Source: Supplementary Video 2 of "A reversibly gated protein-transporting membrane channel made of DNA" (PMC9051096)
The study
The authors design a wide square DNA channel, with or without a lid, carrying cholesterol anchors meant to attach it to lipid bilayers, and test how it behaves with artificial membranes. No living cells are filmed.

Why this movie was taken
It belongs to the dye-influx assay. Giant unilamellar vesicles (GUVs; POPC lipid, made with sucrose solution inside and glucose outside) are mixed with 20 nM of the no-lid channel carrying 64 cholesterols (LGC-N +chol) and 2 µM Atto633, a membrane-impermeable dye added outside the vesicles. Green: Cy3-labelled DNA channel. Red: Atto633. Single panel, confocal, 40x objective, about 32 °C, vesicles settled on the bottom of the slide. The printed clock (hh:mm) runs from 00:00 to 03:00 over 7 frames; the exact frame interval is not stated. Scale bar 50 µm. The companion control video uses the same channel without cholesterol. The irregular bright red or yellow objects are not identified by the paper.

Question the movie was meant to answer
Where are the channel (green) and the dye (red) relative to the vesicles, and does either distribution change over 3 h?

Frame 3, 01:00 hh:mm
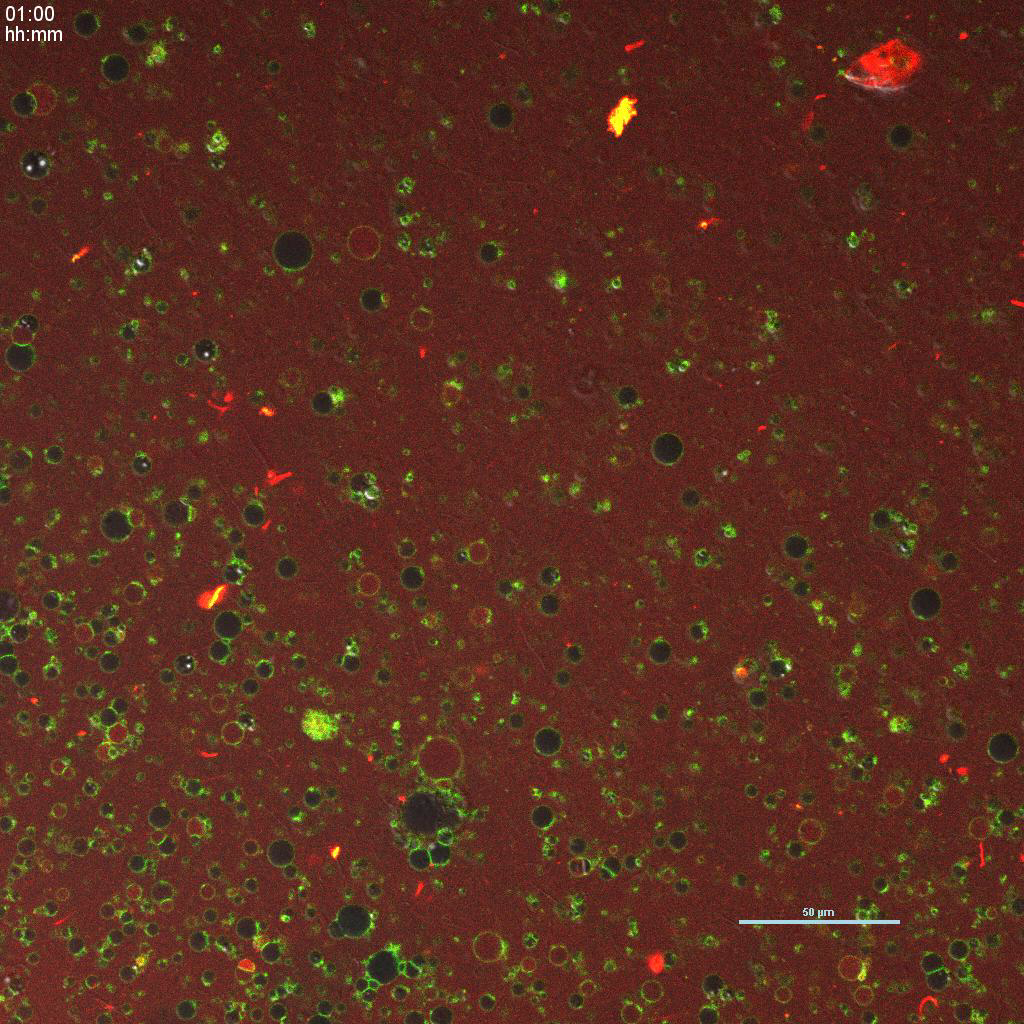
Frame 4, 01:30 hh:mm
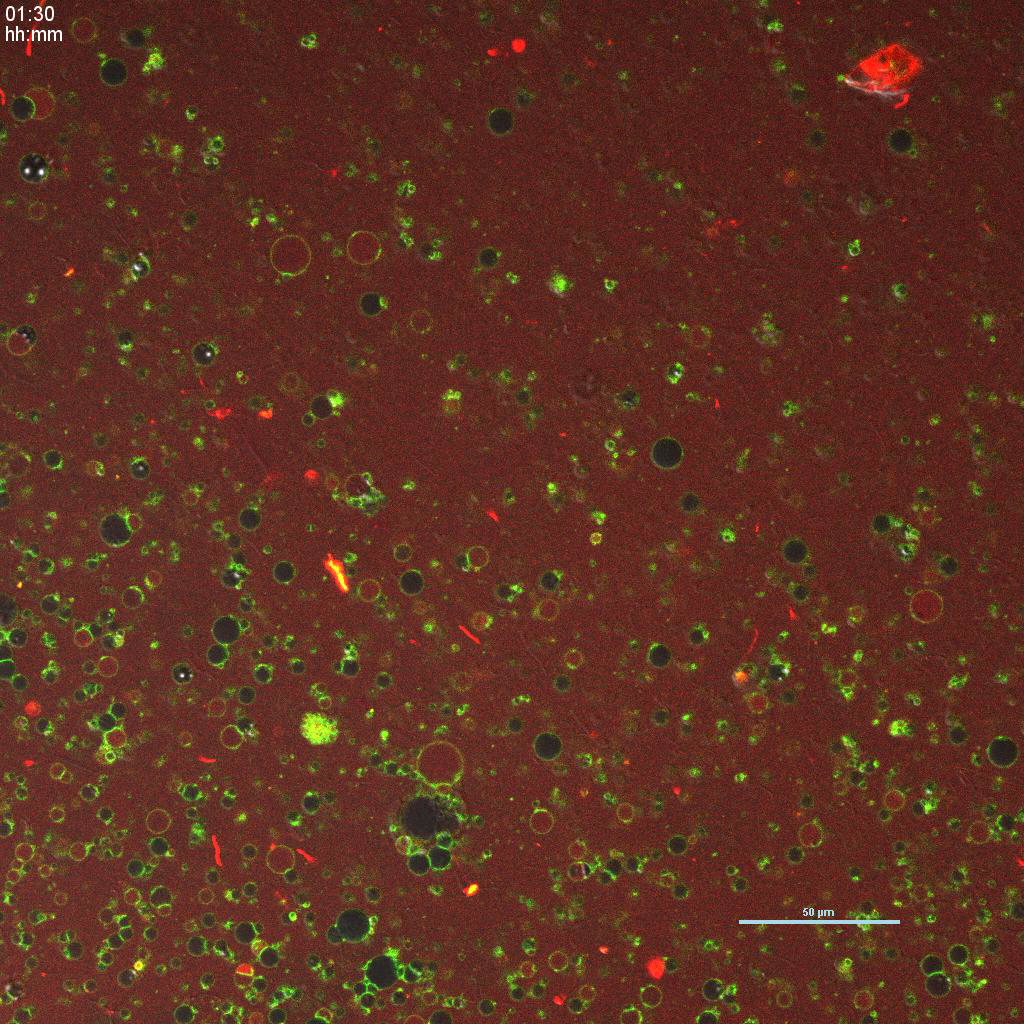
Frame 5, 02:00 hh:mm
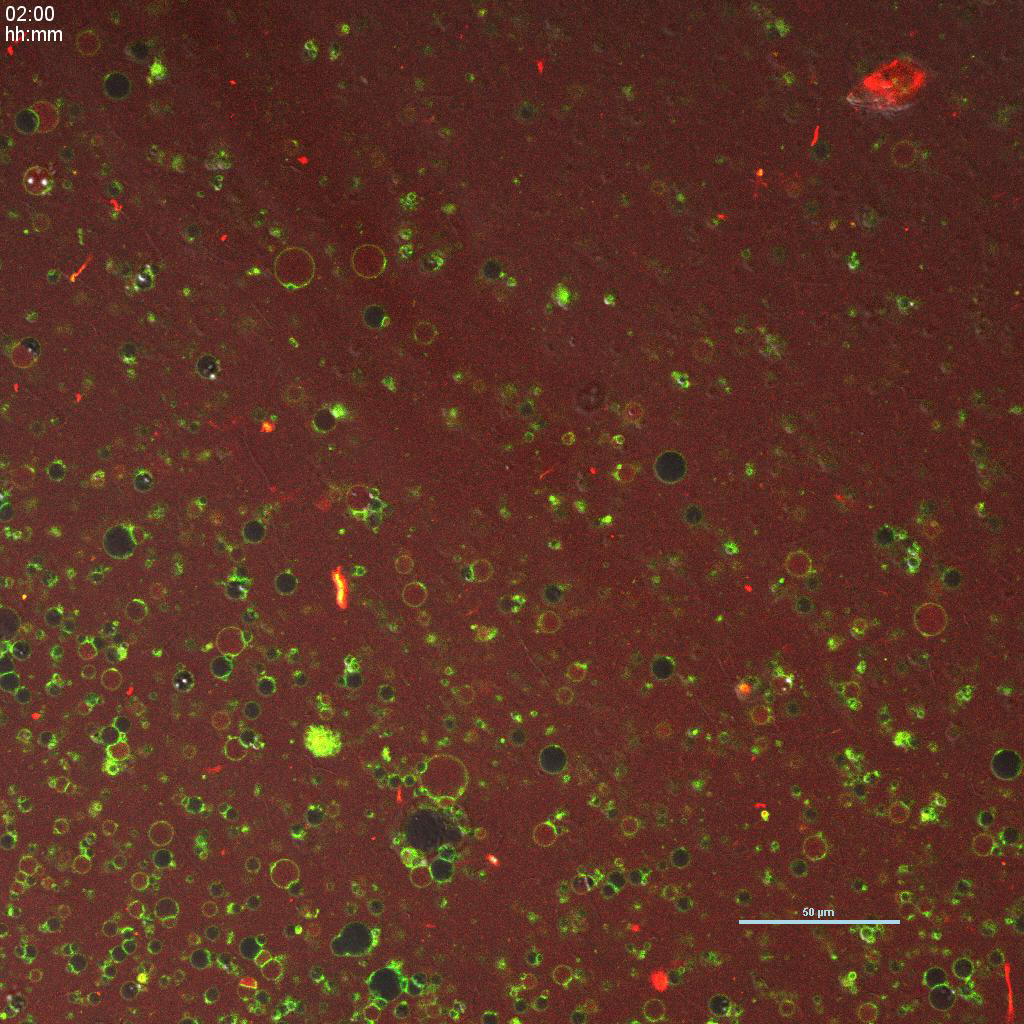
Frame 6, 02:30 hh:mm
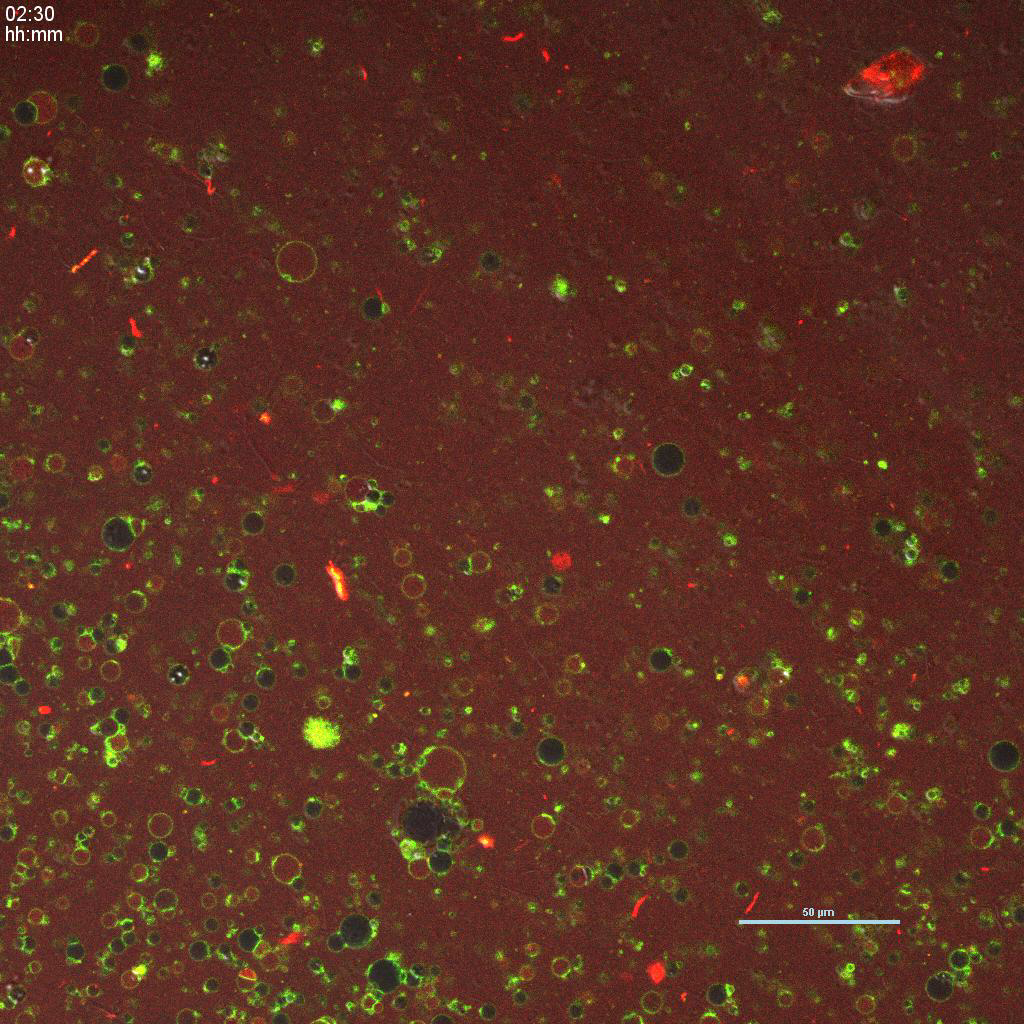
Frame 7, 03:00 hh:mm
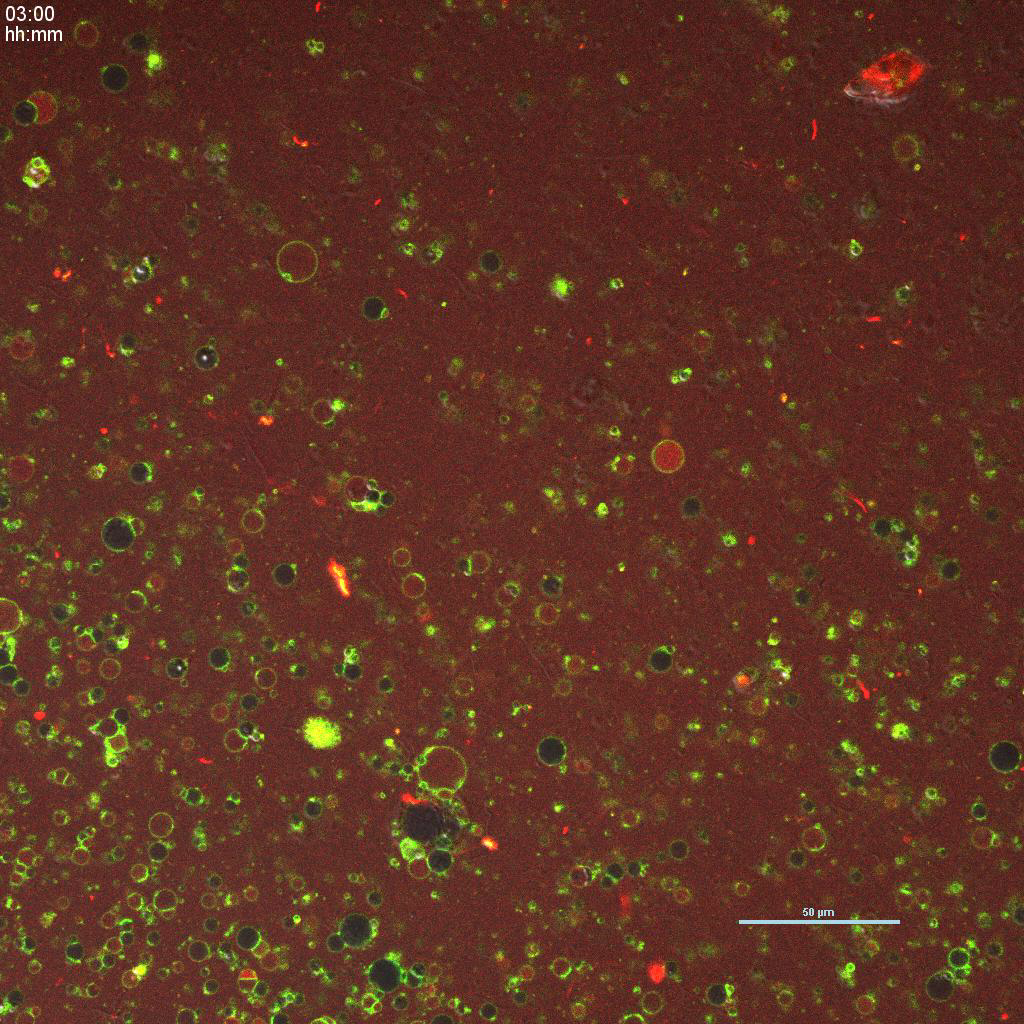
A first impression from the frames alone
Dye rises above the outside level within one interval of filling. Frames: the lumen is dark at 02:30 and clearly brighter than the medium at 03:00, about 1.5 times by the earlier note, while other filled vesicles of similar size sit near the medium level. Established: passive diffusion of free dye stops at equality. Inference: this lumen may hold something that binds dye or changes its brightness. Because the excess appears within 30 min here but builds slowly in the upper-left vesicle, the binding capacity or entry route may differ between vesicles. If the lumen is uniform, soluble or finely dispersed binding partners are more likely than dye on the bounding membrane.

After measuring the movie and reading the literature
One vesicle fills beyond the outside dye
One artificial vesicle goes from empty to about 1.6 to 1.9 times as bright as the surrounding dye between two frames 30 minutes apart, but the film cannot say whether it holds bound dye, newly released dye or dye that simply shines more.

The tests that would decide the cause (raw channels, lifetime, FRAP, washout, a z-stack, later frames) cannot be run on this movie. What follows is one confirmed observation with an untested mechanism.

A 10 µm vesicle is dark for 2.5 h and brighter than the medium at 03:00. Its lumen goes from 45 to 153 in red while the medium is 97. That is 1.58 times raw, or 1.85 after removing the grey background by red minus blue. The lumen is flat to a sharp edge, unsaturated and gains almost no green, unlike a crystal or a loss of focus.

Direct filling above the medium was seen in this vesicle only. In the last frame it is the only one of 29 filled round vesicles measured with a ratio above 1.7; the other 28 lie at 0.75-1.38, median about 1.07. Two objects the detector missed are also bright. The upper-left vesicle goes from 1.33 to 1.71 but starts above the medium. A divided object has one half near 3 times the medium from frame 2 on, slightly lower later, and one half near it; its filling was not seen, and the bright half may be a dye-loving lump, as debris of similar brightness exists in the no-cholesterol movie.

The effect did not repeat: in the open-lid movie, 0 of 8 hand-picked filled vesicles exceed 1.06. GFP lumens look over-filled against the average medium but not against its brightest parts, so they are not counted.

Free dye should stop at equality. This lumen may therefore hold bound or newly released dye, or dye that shines more. Finely dispersed lipid or oil is plausible because the vesicles were made from a mineral-oil emulsion. A dye-rich particle is equally plausible, because a red haze appears beside the vesicle only in the frame of over-filling. The first reader's dispersed binder is allowed, not shown. The fast-versus-slow contrast is weak: one vesicle has a single filled frame, the other was bright at the start.

The paper scores influx by a threshold, and the figures opened show filling to about the outside level. Fig. 5 and SI Figs 19-21 were not viewed. The nearest work opened, the T-pore Atto633 assay (PMC5036142), does not mention over-filling in the passages read. What is left as new is one over-filled vesicle, probably reflecting vesicle contents or dye particles. The practical lesson is that a fill threshold hides such cases.

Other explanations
1. Dye brighter per molecule inside (sucrose, less quenching), about 15%. For: interior starts as sucrose, outside holds glucose, HEPES and NaCl. Against: most filled vesicles here and all 8 in Video 5 sit near 1.
2. Charge-driven accumulation of dye, about 8%. Against: an open wide pore should collapse it and neighbours lack it. Untested.
3. Out-of-plane particle or labelled cap, about 10%. For: adjacent red haze. Against: flat profile to a sharp membrane edge. No z-stack.
4. Display scaling or shading as the whole cause, about 5%. It makes the factor uncertain (1.6-2.3); a monotonic display would keep the sign.
5. A different vesicle in the same place, about 2%. Position moves 3 px and radius is about the same; 30 min sampling cannot exclude it.

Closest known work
PMC5036142 (opened, passages) is nearest: DNA T-pore, Atto633 entry into giant vesicles, including inverted-emulsion vesicles. Same: dye, lag, then sudden filling. Left as new: a lumen ending above the outside level; the passages read do not mention it; its figures and supplement were not seen. PMC3913624 (opened, passages): many water-soluble dyes interact with bilayers; supports dye-lipid binding in general, but the returned passage does not list Atto633 and no lumen is involved. PMC6906287 (abstract only, not opened): size-selective DNA nanopore. Checks found no report of over-filling; they search titles and abstracts only.

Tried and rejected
Saturation, whole-frame brightening and green bleed-through do not explain the target. Cy3-DNA as lumen binder: green too low for obvious loading; unlabelled DNA not excluded. Against my reading: Video 5 gives 0 of 8; one vesicle there first measured 1.29 and 1.17 but 1.03-1.04 once dark neighbours were excluded, so it was dropped. GFP excess in Video 8 reached 1.76, fell to 1.06-1.31 with dark areas excluded and about 1.0 against the brightest local medium: not counted. In Video 3, with no cholesterol, uniform red lumps 2.9-3.3 times medium were flagged; they look like debris, and show that bright uniform red does not need channel-mediated entry, which weakens the divided object. The automatic bright-disc search in Videos 4 and 5 found no over-filled vesicle but has a noise cut-off that was not validated there, so it is not used as a negative. Fixed-offset ratios inflate small vesicles (up to 1.51); red minus blue preferred.

